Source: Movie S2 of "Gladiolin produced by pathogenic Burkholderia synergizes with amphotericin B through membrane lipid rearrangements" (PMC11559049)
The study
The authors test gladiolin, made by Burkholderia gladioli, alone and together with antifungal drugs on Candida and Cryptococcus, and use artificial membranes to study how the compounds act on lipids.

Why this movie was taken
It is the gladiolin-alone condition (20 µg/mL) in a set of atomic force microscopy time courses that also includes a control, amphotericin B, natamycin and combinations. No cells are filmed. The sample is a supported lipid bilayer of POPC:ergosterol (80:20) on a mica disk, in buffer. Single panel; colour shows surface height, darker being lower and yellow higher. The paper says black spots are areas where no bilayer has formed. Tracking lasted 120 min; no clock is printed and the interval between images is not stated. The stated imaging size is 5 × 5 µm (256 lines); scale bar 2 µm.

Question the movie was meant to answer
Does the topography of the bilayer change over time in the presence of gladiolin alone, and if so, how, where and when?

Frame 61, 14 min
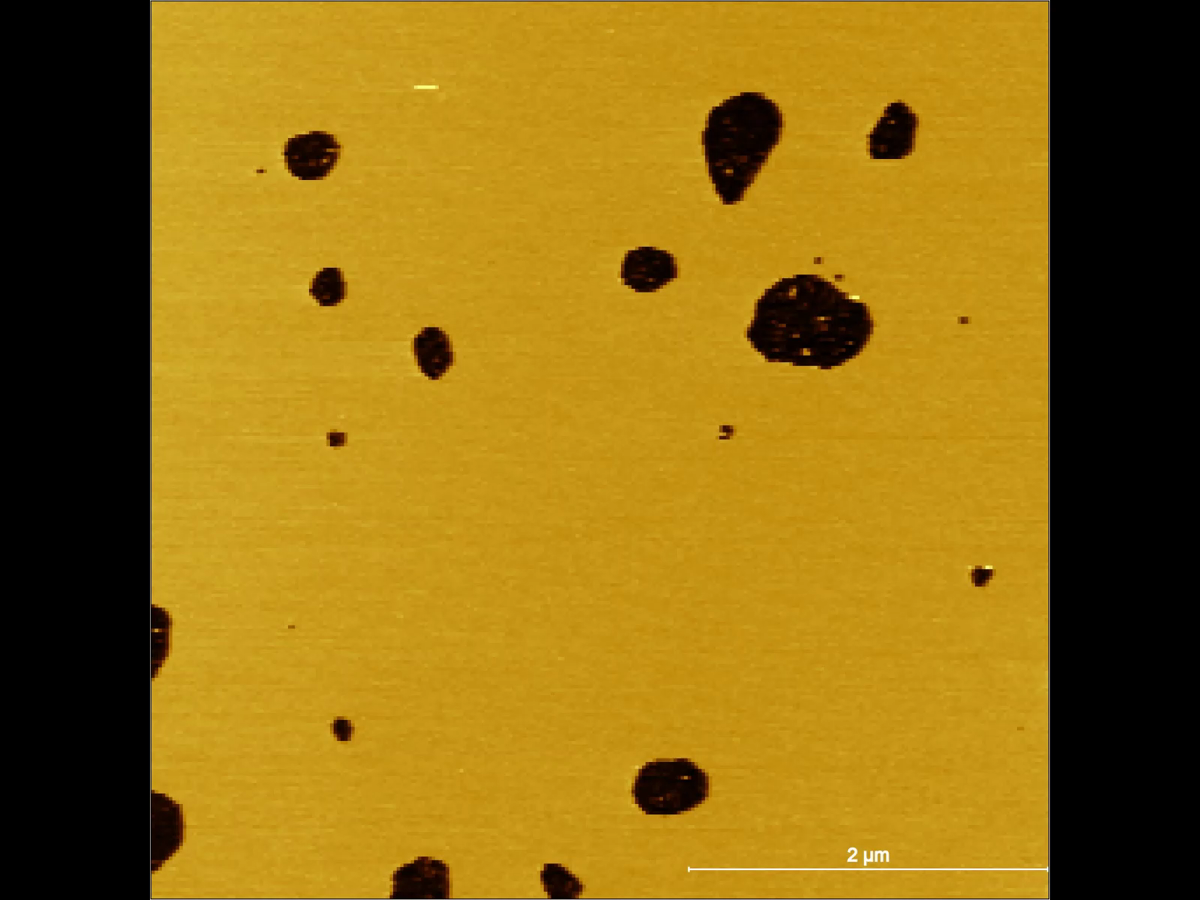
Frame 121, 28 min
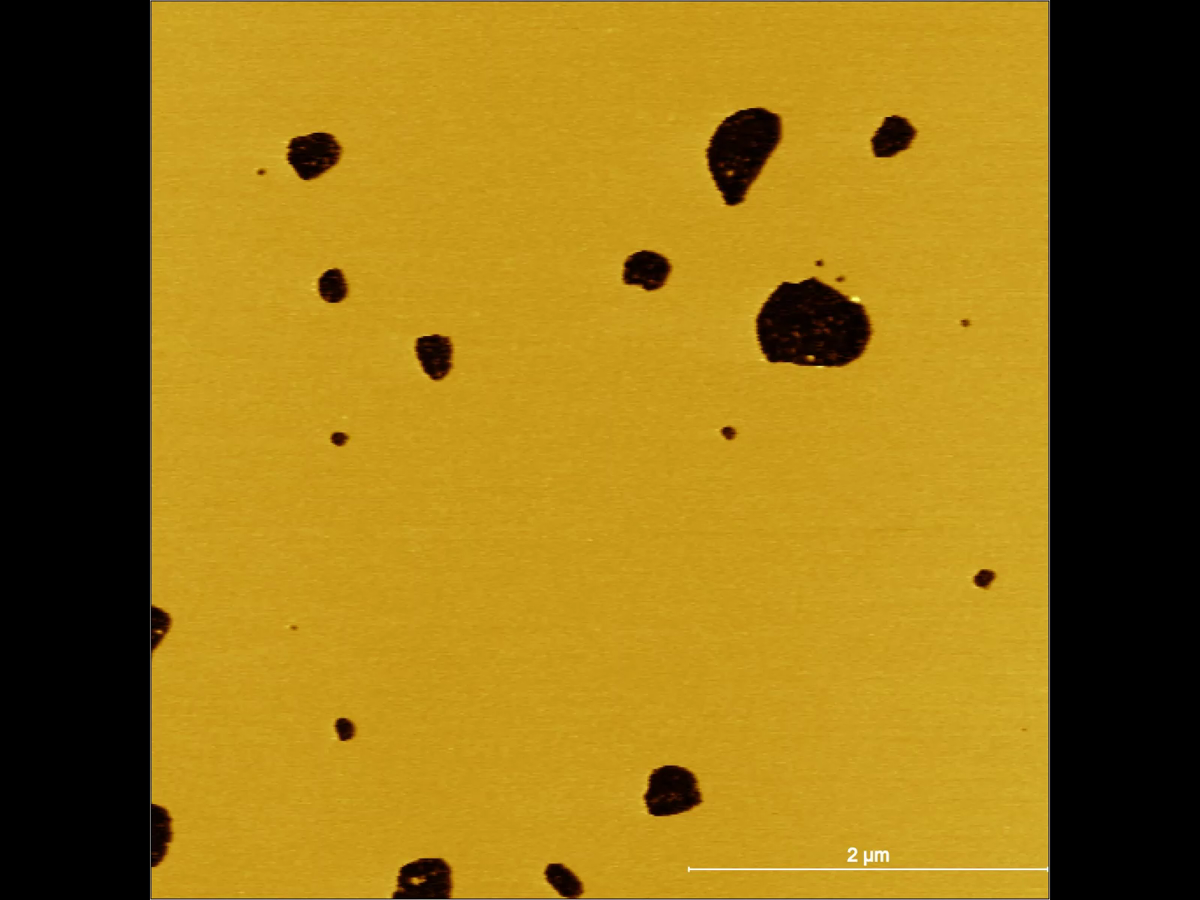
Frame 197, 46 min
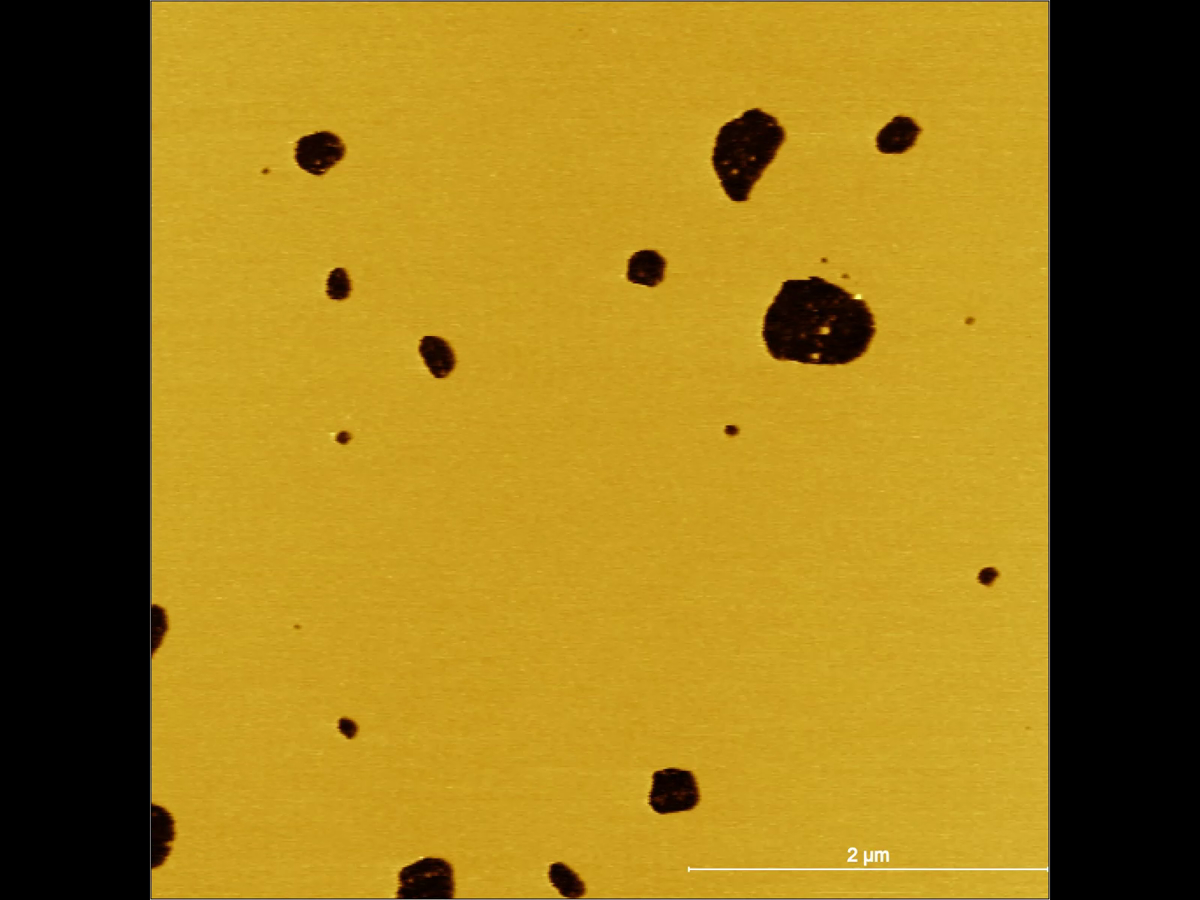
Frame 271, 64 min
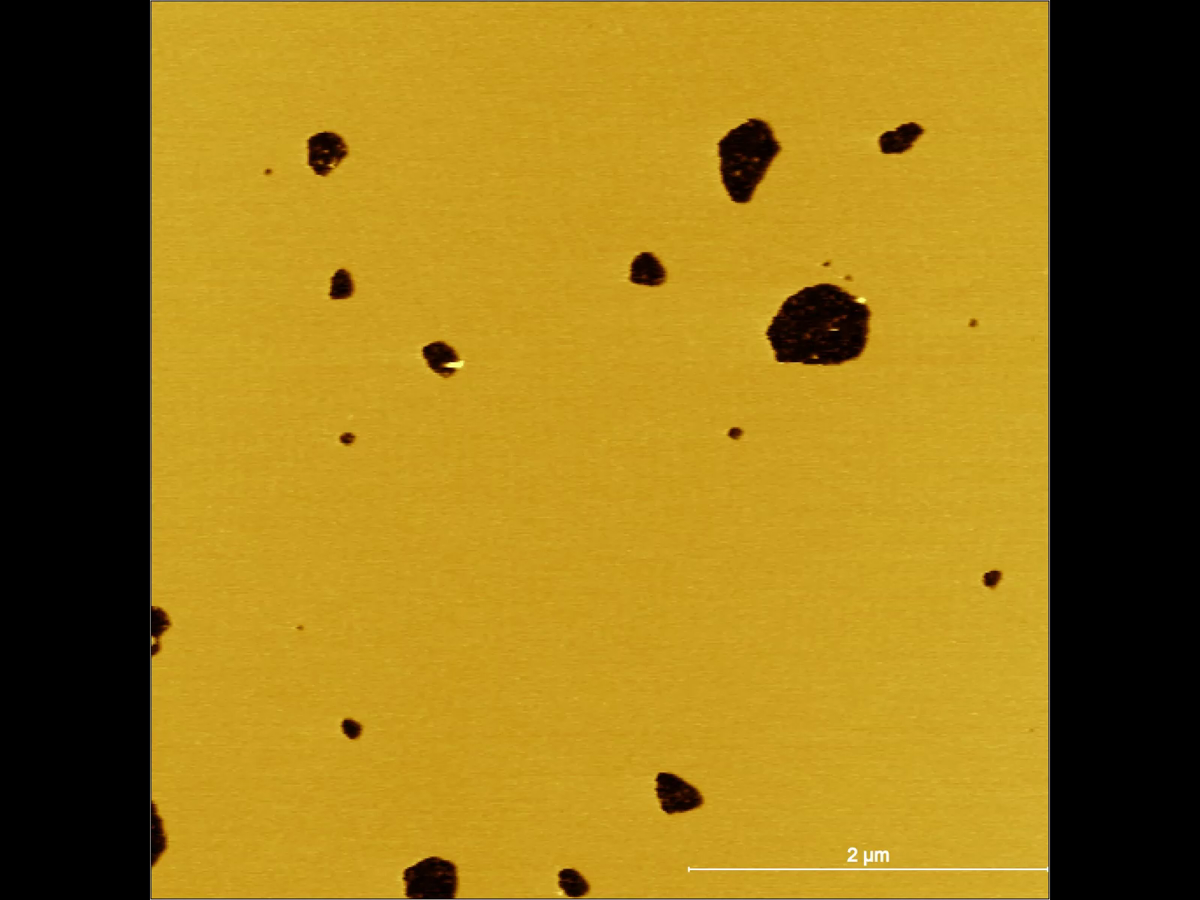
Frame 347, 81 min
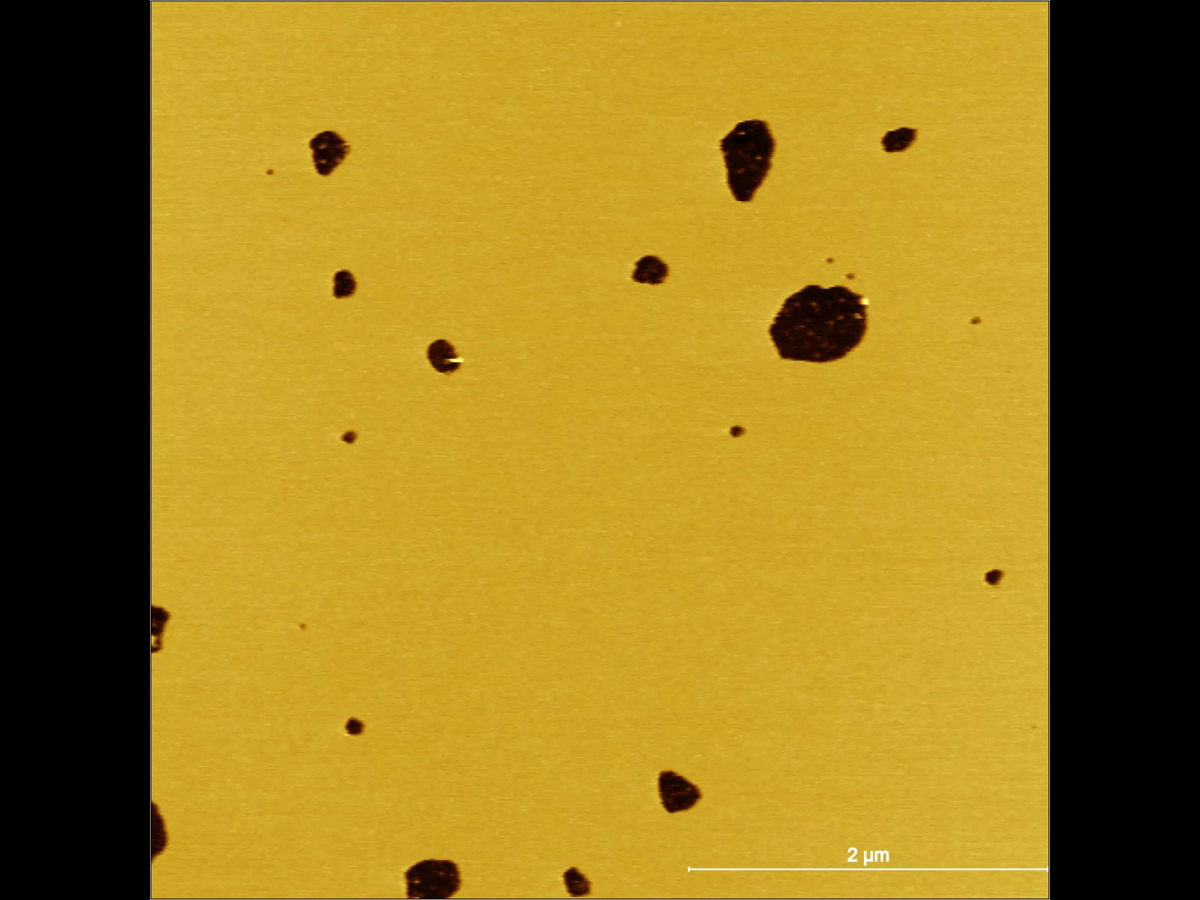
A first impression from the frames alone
Rim advance does not scale with curvature: medium and large gaps close by similar distances while pinholes stay open. From the area losses in the notes, the largest gap (just over 40%) and the smaller low-field gap (roughly 70%) correspond to broadly similar inward rim distances, whereas pinholes move only about 10 nm and none seals. Simple line tension predicts the strongest drive at the smallest holes, so tension alone does not set the rate. A sheet-wide spreading pressure would give similar distances at large rims, with pinholes held by mica defects or adsorbed material. A third option is that gladiolin or displaced lipid stabilises highly curved edges. The mechanism is inference, and tip width limits pinhole measurements.

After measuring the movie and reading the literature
Bigger membrane holes closed further, in one film
In one film of an artificial membrane with gladiolin, the edges of eight larger holes moved in by 36 to 93 nanometres while those of three pinholes moved only 10 to 12, but nothing shows that gladiolin is the cause.

Whether gladiolin causes the pattern below is untested: there is one film per condition, and some companion movies speak against it.

What is seen is simple. After the drug card, 11 of 12 complete gaps in this bilayer shrink. Three pinholes, 39-52 nm in radius, lose 10-12 nm and none seals; a fourth dot does not change. An integrated-depth measure agrees for the three. That half of the observation holds. The other half does not: the eight gaps above 90 nm lose 36-93 nm, not similar distances, and in general the larger lose more (rho 0.90, n = 12). The rule is loose. The largest gap loses only 66 nm, and fractional area loss is not constant.

A blunt tip is unlikely to create the large advances. A fixed offset cancels, and blunting would shift all rims alike, so the pinholes cap it near 10-12 nm (inference). The pinholes' own change, half a raw pixel, is less certain, and no tip correction was possible.

In the solvent control the trend is opposite: 7 of 7 gaps below 120 nm shrink and 4 of 9 above 150 nm grow, though one loses 101 nm. That resembles coarsening by edge tension. But the contrast is not specific to gladiolin. Natamycin alone gives a weak trend in the same direction as S2 (rho 0.62, n = 15, poor tracking). Amphotericin B alone also closes gaps. Amphotericin B with gladiolin seals small gaps, and natamycin with gladiolin does not close its large one. The control lost hole area early too, and a scan disturbance lies beside the largest early drop in S2.

The first reader was right that line tension alone does not set the rate in this film, and pinning of pinholes remains plausible. The expected equal distances were not met. My best reading is that the sheet gained or redistributed area, about 2.4% of the field, mostly into wider gaps. Slow gladiolin insertion, suggested by the paper's SPR, is one possible source. The nearest paper opened simulates excess lipid, where pores begin to close regardless of size. Only the measured size dependence on mica is left as new.

The paper states no structural change with gladiolin. Both figures with this film, Fig. 5 and Fig. S4, show the shrinkage without comment. I found no report of the size dependence in ten searches of open papers (36 among them). Replicate films with solvent, natamycin and several gladiolin doses, plus unscanned fields, would decide it.

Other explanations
1. Line tension alone (10%): should close the smallest fastest; 3 of 3 pinholes contradict it in S2. It fits S1 better. 2. Pinning of pinholes by mica defects or debris (about 50% as reason they persist): untested; small holes did seal in S1, S3 and S4, so closing is detectable. 3. Gladiolin stabilising curved edges (5%): pinholes also persist with natamycin alone and sealed in AmpB + gladiolin. 4. Tip: a constant tip offset cancels in a radius change; blunting would shift all rims alike, so pinholes cap it near 10-12 nm (inference). Cannot explain the large advances; could explain the pinholes' own 10 nm. No tip correction was done. 5. Raster or threshold: pinholes are 4-5 raw pixels wide; integrated depth agrees. 6. Film-to-film variation, scanning force (750 pN) or solvent (40%): cannot be excluded with one film per condition.

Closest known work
Nearest, opened: PMC6458407, simulated bilayer pores. Small pores close and large ones grow; with 4.4% extra lipid, pores first close regardless of size. Same idea of excess area against edge energy; differs in nanometre pores, no support, no drug. What is left as new is only the measured size dependence on mica in one gladiolin film. PMC11559049 (opened, source): same film, reports no change. PMC12735085 (opened): Pep-1 on lipid patches by AFM, pits expand, opposite direction. PMC10625111 (opened): photolipid area gain and patch thickness; no hole closure in passages read. PMC10672887 and PMC7762259: abstracts only.

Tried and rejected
First drift-corrected tracking had the wrong sign and lost most gaps; redone. Local curvature against local advance: median rho 0.34 in S2, 0.01 in control, but -0.41 in the pre-drug null of S2, so the test is biased and unused. The 35% threshold failed in both films tested. Debris filling the pinholes: the two larger ones stay at about 0.80-1.05 of full depth; the 39 nm one falls from about 0.94 to 0.70, then recovers to 0.87, so partial filling or tip limits cannot be excluded there. My earlier claim that gladiolin reverses the control trend is withdrawn: natamycin alone also gives a weak positive trend.

